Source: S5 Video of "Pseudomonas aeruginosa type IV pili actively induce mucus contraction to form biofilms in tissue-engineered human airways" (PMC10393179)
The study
The authors grow primary human bronchial epithelial cells as a tube inside a collagen/Matrigel gel (an "AirGel"), with air in the lumen and a mucus-secreting, ciliated lining. They put P. aeruginosa in the lumen and film live how the bacteria colonise the mucus.

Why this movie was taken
It is part of the basic description of bacteria on native mucus, before the mutants are compared. The bacteria (orange) constitutively express the fluorescent protein mScarlet; the caption names no strain, but the matching text and figure point to wild-type PAO1. Mucus (green) is labelled with fluorescein-conjugated jacalin, a lectin that binds glycans. Epithelial cells are not among the colours listed for this movie. Single panel, spinning disk confocal; the related figure uses maximal intensity projections of z-stacks, probably also used here. The printed clock runs from 0 to 60 min, with 0 min being 6 h 10 min after inoculation; 13 frames, so about 5 min apart. Scale bar 50 µm.

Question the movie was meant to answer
How do the bacteria and the mucus they sit on behave over one hour, several hours after inoculation?

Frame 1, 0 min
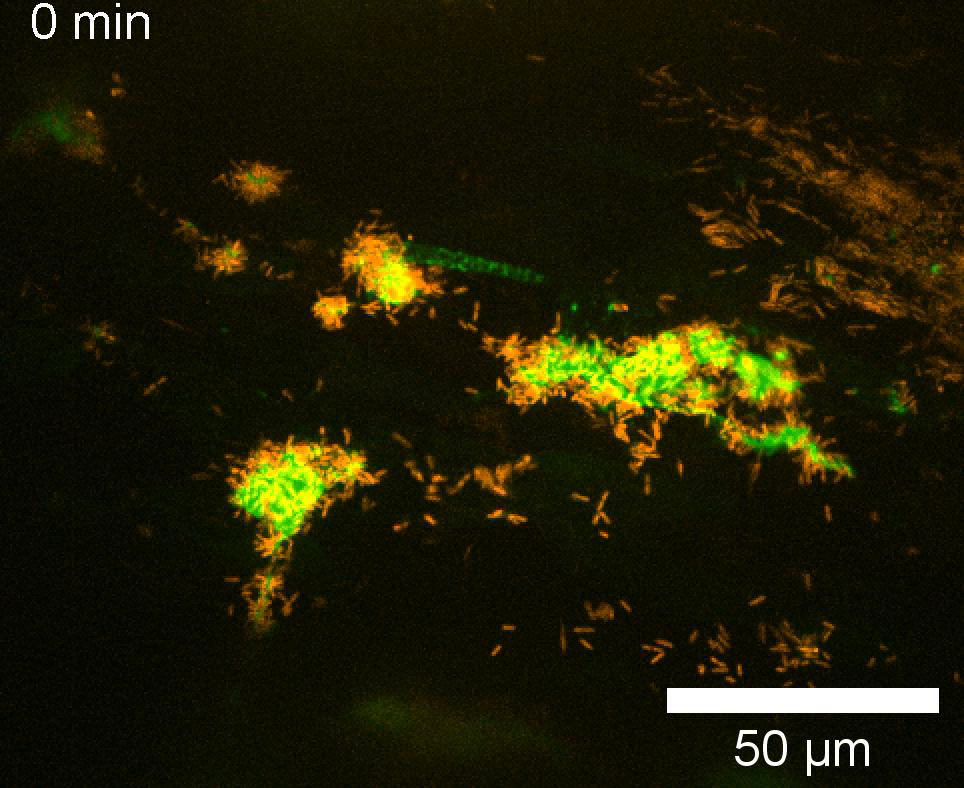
Goblet cells in this engineered airway secrete mucins, heavily glycosylated polymers that swell into a hydrated gel over the epithelium. In a healthy airway, beating cilia carry that gel and whatever it traps out of the lung. *P. aeruginosa* can swim with its flagellum and pull itself over surfaces with retractile type IV pili, so mucus may be both a trap and a foothold for it. The hour ahead tests how the two behave together: whether bacteria spread, divide or gather, and whether the gel stays passive, is cleared or is reshaped.

Six hours after inoculation, the bacteria have already colonised the mucus unevenly. mScarlet-labelled rods crowd over and around the jacalin-labelled clumps, the largest some 60 µm long, while single cells lie scattered between them. Smaller clusters surround only a little mucus, and one thin mucus strand running from a colonised clump is nearly bare. A broad field of bacteria, many lying roughly parallel, has little jacalin signal; they may sit on the epithelium or on mucus the lectin labels poorly. Preferential attachment, local growth or gathering of mucus by the bacteria could each give this pattern, and one frame cannot separate them. If this is a projection, overlap alone does not prove contact.

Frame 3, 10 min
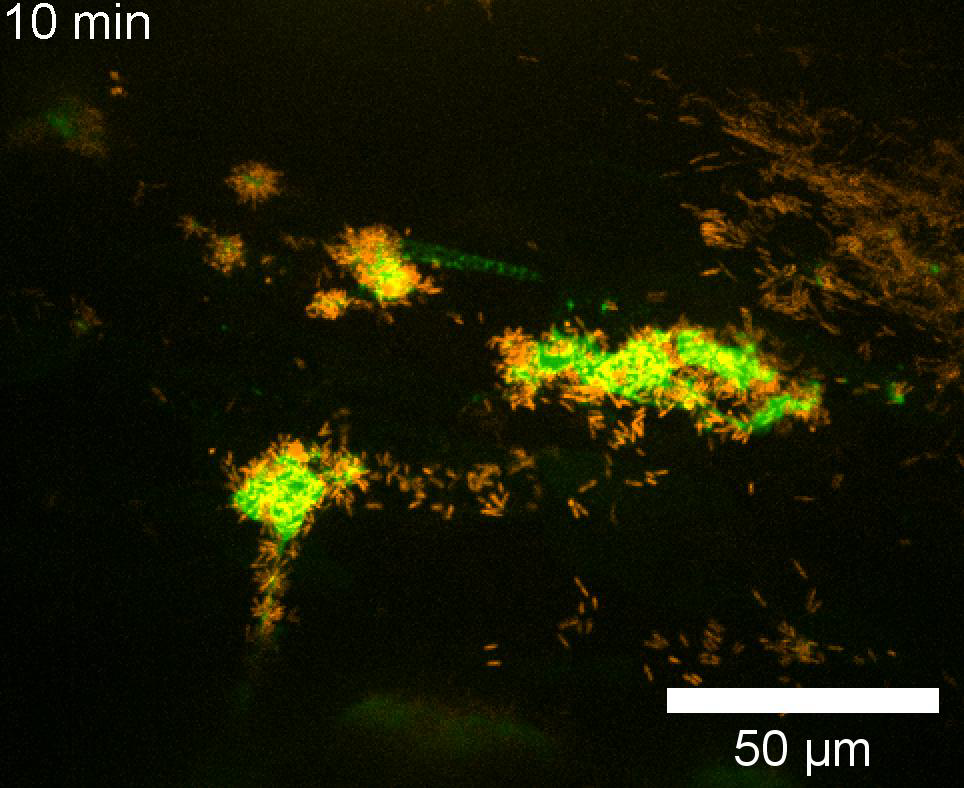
The bacteria-laden mucus is beginning to contract locally. At the end of the largest clump, the protruding mucus arm swings and draws back toward the main mass, its tip moving roughly 15 µm at a similar pace over both five-minute steps, with its attached bacteria. The compact clump and the nearly bare strand barely move, which argues against bulk flow or ciliary clearance of the whole layer.

One plausible cause is bacteria pulling on the gel: type IV pili that grip mucins and retract would draw the fibres together. Single pili retract at around a micrometre per second in other work, so this slower movement could reflect many uncoordinated pulls against a viscoelastic gel. Elastic recoil of a stretched strand, or local ciliary forces, could also explain it.

Scattered bacteria have meanwhile changed positions and groupings, so many are still mobile, though five-minute sampling cannot separate twitching from swimming or drift.

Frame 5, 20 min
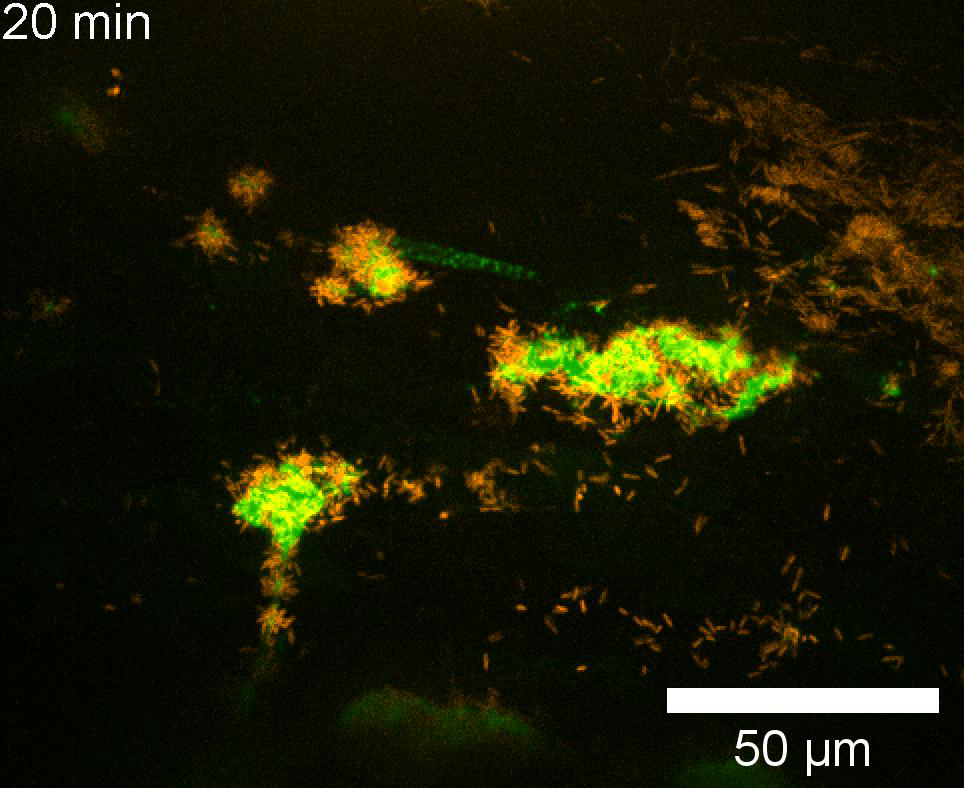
The contraction continues and now brings separate aggregates together. Two small bacterial clusters with faint jacalin signal, about 8 µm apart at 10 min, have become one by 15 min and remain joined at 20 min. The satellite cluster beside the clump bearing the bare strand is also drawn in against it. Fusion this fast, in roughly a quarter of a typical *P. aeruginosa* doubling time or less, points to movement rather than growth.

The large clump's arm keeps folding toward the main mass but slows: its tip moves about 5 µm by 15 min, then about 2 µm. Mucus that stiffens as it is compacted could resist further pulling, though a relaxing elastic strand would slow too. The nearly bare strand barely changes, consistent with bacteria supplying the force, probably by pilus retraction on mucus fibres, including some linking clusters but too thin to see. Scattered rods keep rearranging, and some in the jacalin-poor field gather into a denser patch.

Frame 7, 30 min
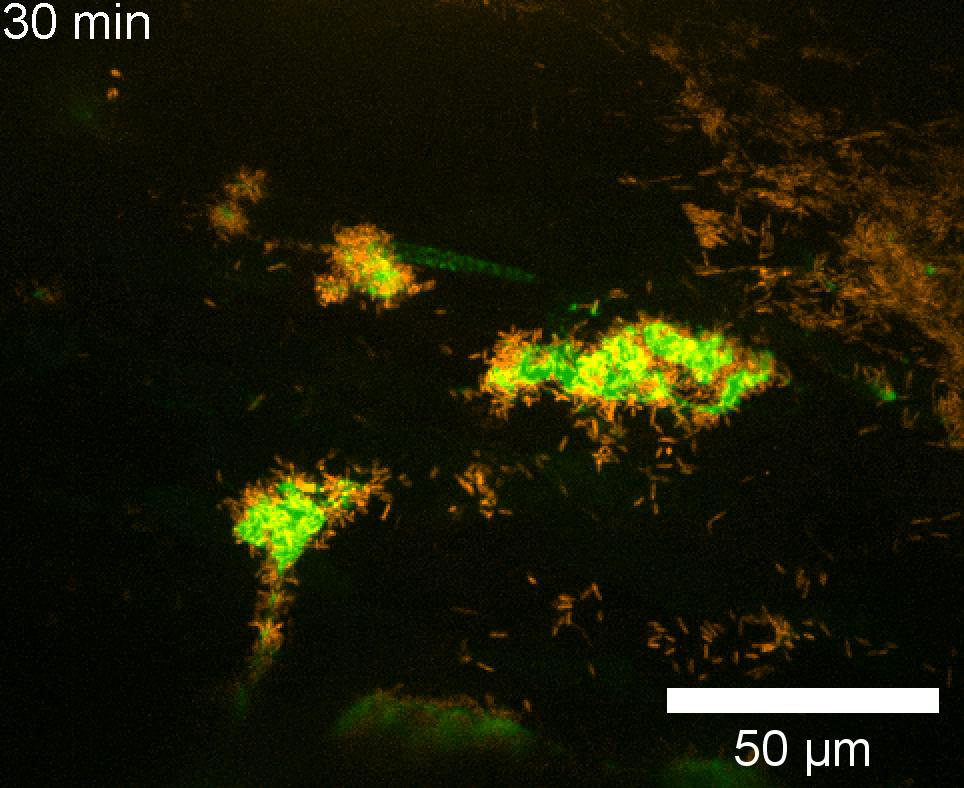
Contraction keeps drawing clumps together, and the lower clump now moves as a body. Its mucus shifts about 3.5 µm toward its tail, and the tail's far bacterial knot moves about 2 µm the same way, so the gap between them closes by only 1 µm or so. The bacteria-coated tail may be shortening slightly, but most of the travel looks like clump and tail being pulled along together. The two small clusters upstream of the strand-bearing clump close from about 12 to 9 to 7 µm between centres and now touch, mostly because one moves. A file of bacteria reaching from the strand-bearing clump toward them may mark a mucus fibre too faint to see.

The large clump's arm keeps folding in, its end withdrawing another 4–5 µm and curling around a pocket of bacteria. Bacteria between the lower clump and its neighbours have thinned out, while more crowd its side arm, so some probably joined it. The dense patch that had formed in the jacalin-poor field loosens again, so gathering away from labelled mucus can reverse. The bare strand still holds its length. These different directions argue against one shared flow and fit local bacterial pulling, though elastic recoil remains possible.

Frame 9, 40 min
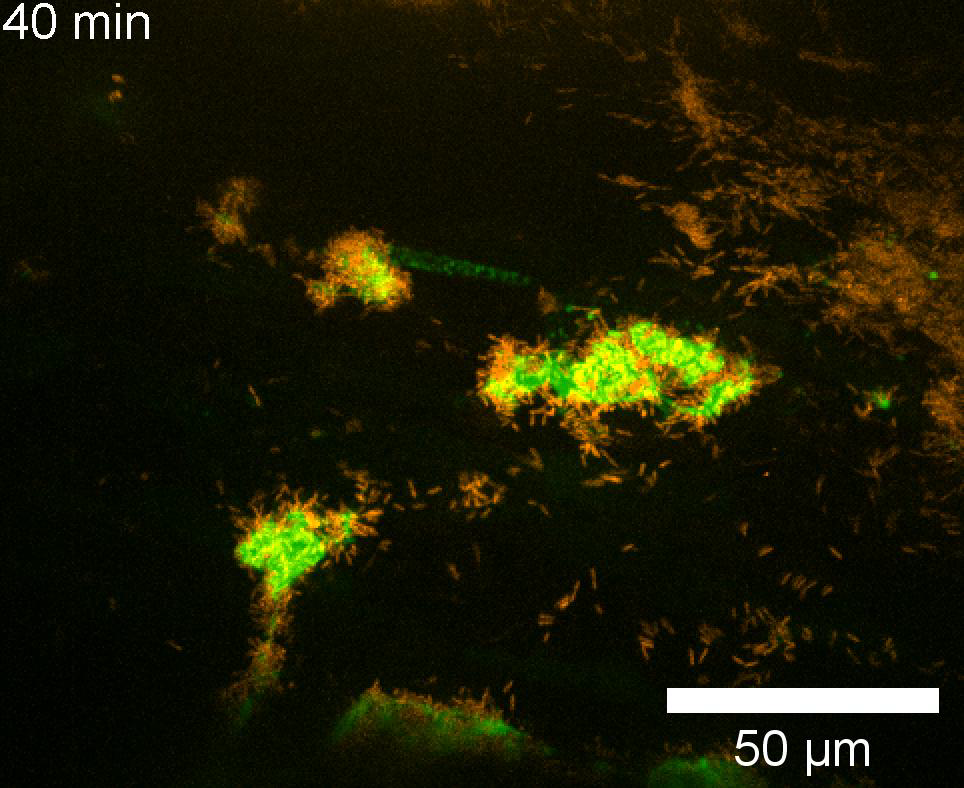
The mucus aggregates are still contracting, and the lower clump now advances together with its tail. Its mucus moves just over 3 µm toward the tail by 35 min, then only 1–2 µm. The tail's bacterial knot keeps pace in both steps, so the segment between them does not shorten; the pull probably comes from farther along the tail.

The large clump's folded arm draws in about another 3–4 µm, and a thin mucus streak off that end collapses into a fleck ringed by bacteria. The two upstream clusters now form one irregular aggregate, while the isolated pair of rods beyond them barely moves, which again argues against shared drift. The bare strand keeps its length.

In the jacalin-poor field, bacteria gather into tighter patches with gaps between them, probably by surface motility and cell-cell contact, and the field pushes its edges outward, covering about a fifth more area than at 30 min. Rods also span the gap between the lower and large clumps; an unseen fibre could guide them, but chance spacing is possible.

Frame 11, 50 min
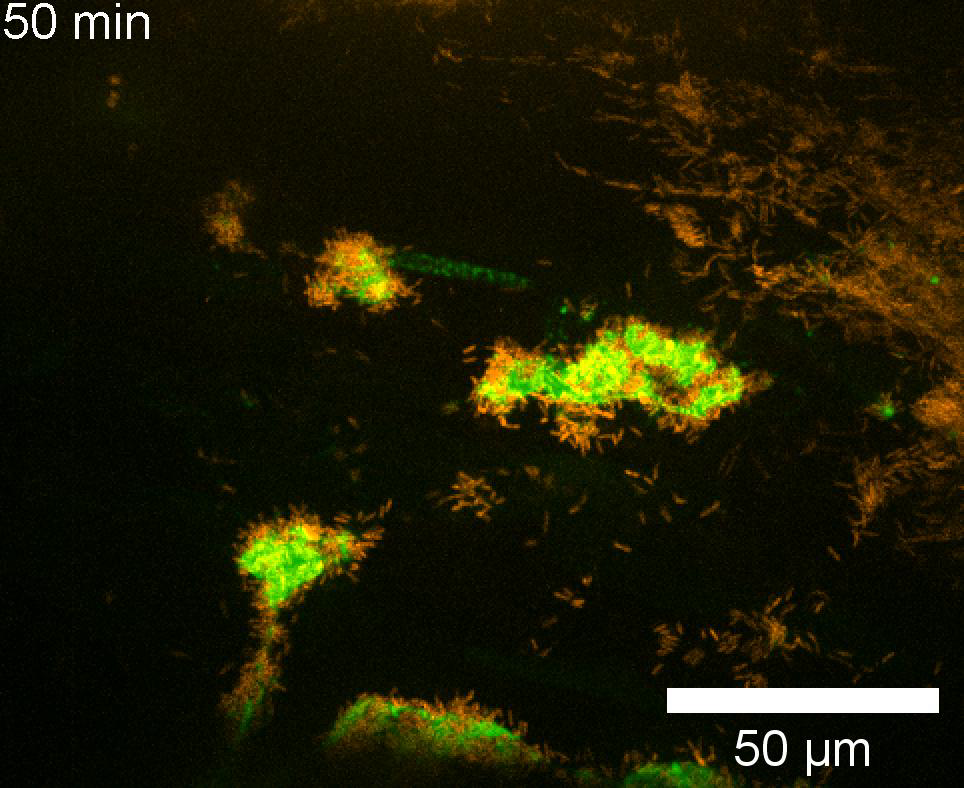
The contraction is slowing, and the lower clump is still being drawn along its tail. Its mucus advances only about 2 µm in ten minutes, half of what it did in the previous ten, and the tail's bacterial knot moves about 2 µm the same way. The segment between them therefore keeps its length, which again supports a pull from farther down. Pilus retraction by tail bacteria or elastic tension in that strand could supply it. The clump also leaves behind most of the rods that spanned the gap toward the large clump, which weakens my guess of an unseen fibre there.

The large clump's folded arm withdraws only about another 2 µm, and the bacteria fringing its underside sit closer to the mucus, probably because the compacted gel now resists. The bare strand keeps its length.

The mucus mass beyond the lower clump turns sharp between 40 and 45 min, and it too proves to be densely fringed with rods. A change this abrupt, with the tail's far end sharpening at the same time, is more likely a shift of the imaged depth than colonisation within five minutes.

Bacteria away from labelled mucus keep regrouping: scattered rods beyond the lower clump draw into a looser cluster, and a new patch forms beside the jacalin-poor field.

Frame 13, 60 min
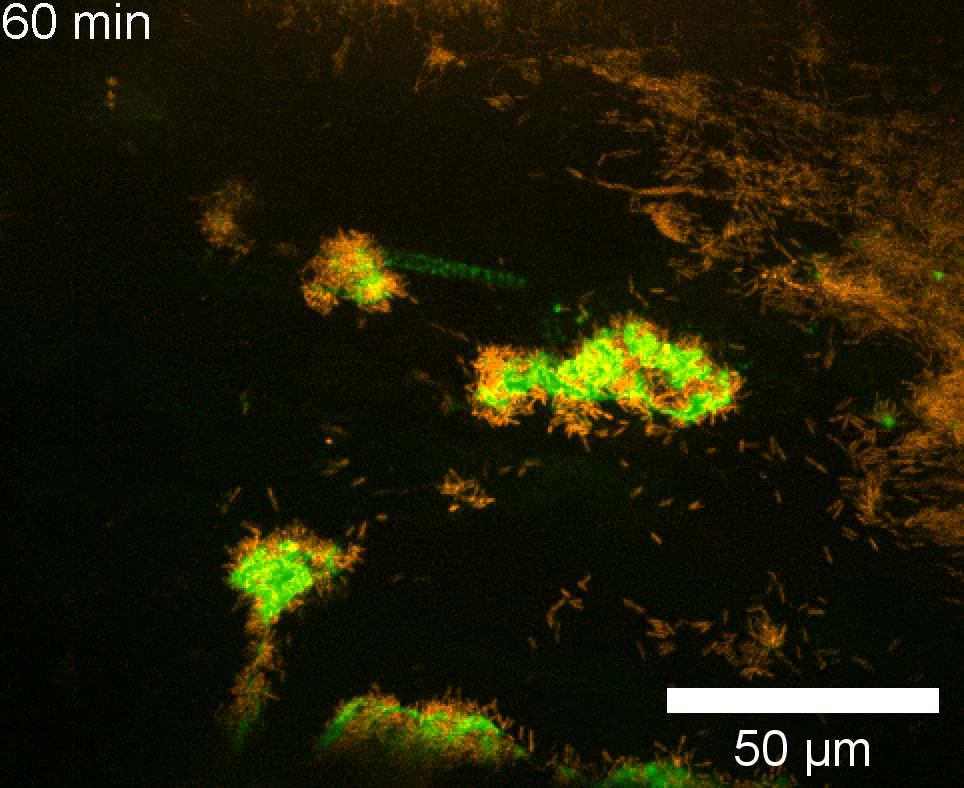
The aggregates no longer slow together: the large clump is almost compacted to a standstill, while the lower clump keeps travelling. The large clump's folded arm withdraws only 1–2 µm, the rods protruding beyond its end are gone or drawn in, and those along its underside sit closer. The lower clump moves about 3 µm toward its tail, slightly more than in the previous ten minutes. The tail's knot follows by about 3 µm, and so does the faint mucus beyond it, so clump and tail move as one unit and the pull again seems to come from farther down. The faint outlines of the epithelial cells shift by only about 1 µm, mostly across that direction, so drift explains little of it.

Away from labelled mucus, the jacalin-poor field gathers into denser bands and patches and keeps advancing, with rods spreading past the far end of the large clump, which fits continued surface motility. Dim rods also lie end to end between the strand-bearing clump and the large clump, perhaps along a thin mucus thread.

Over the hour, bacteria-laden mucus has folded and gathered while the nearly bare strand never shortened. Pilus retraction on mucus fibres probably drives this, but elastic recoil remains possible; pilus mutants and bacteria-free mucus would test it.

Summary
Goblet-cell mucins form a soft gel over the airway lining, and *P. aeruginosa* uses it as a foothold. At 0 min, rods already crowd the jacalin-labelled clumps. The colonised gel then compacts. The large clump's arm swings inward by 10 min and folds back by 20 to 30 min, shortening the clump from about 67 to 50 µm by 60 min. Small bacterial clusters merge between 10 and 40 min, faster than growth could explain. The lower clump travels roughly 15 µm along its bacteria-coated tail, fastest between 25 and 40 min, and from 30 min its tail moves with it. The nearly bare strand keeps its length of about 25 µm.

By 50 to 60 min the large clump has almost stopped, but the lower clump has not. Bacteria elsewhere keep regrouping and spreading. Retracting type IV pili, pulling on mucus fibres and on neighbouring cells, would probably produce this pattern; single pili retract at about 0.7–0.8 µm/s in other work [PMC5385500], far faster than the mucus moves here. Elastic recoil or ciliary forces remain possible.

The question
Bacteria and mucus move together: the mucus folds, compacts and travels with its attached bacteria, clusters fuse, and cells away from labelled mucus stay mobile. The movie answers the descriptive question clearly. Folding shows at 0, 20 and 30 min, fusion of the two upstream clusters at 20, 30 and 40 min, and the lower clump's travel at 20 through 60 min. The different directions, the steady strand and faint epithelial outlines that shift by no more than about 2 µm argue against stage drift or one bulk flow.

It answers the causal question only partly. This movie has no bacteria-free control or pilus mutant, the strand is a single comparison, and part of the scene moves in or out of focus, so some apparent shortening could be tilt. The study's companion movies help: over about half an hour, mucus without bacteria only shifts slightly and does not fold, and mucus carrying pilus-less Δ*pilA* bacteria flows along with them without gathering into compact clumps. A higher-contrast view of this same field, covering the first 30 min, also shows a thin mucus thread joining the strand-bearing clump to the large clump, so at least one fibre does link aggregates.

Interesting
1. The jacalin-poor bacterial field spreads by tens of micrometres between 0 and 60 min, covering roughly half again as much area, with rods in aligned files. They may be twitching along the epithelium or on poorly labelled mucus. I am moderately sure it spreads, because rods already in view do not sharpen meanwhile, though focus drift could reveal extra cells. A second mucin stain, a membrane label and faster z-stacks would test this.

2. The mucus mass beyond the lower clump, faint at 0 min, is sharp and fringed with rods from 45 min. It could be newly colonised, or simply moving into the imaged depth. I favour the depth change, because it sharpens abruptly between 40 and 45 min and a cluster at the opposite side fades by 30 min. Deeper stacks with beads fixed in the matrix would separate these.

3. The large clump's arm closes around a bacterial pocket from 30 min and keeps it to 60 min. Compaction might shelter enclosed bacteria from antibiotics or immune cells; this is speculative. Three-dimensional imaging, tracer diffusion and live/dead staining after treatment would test it.

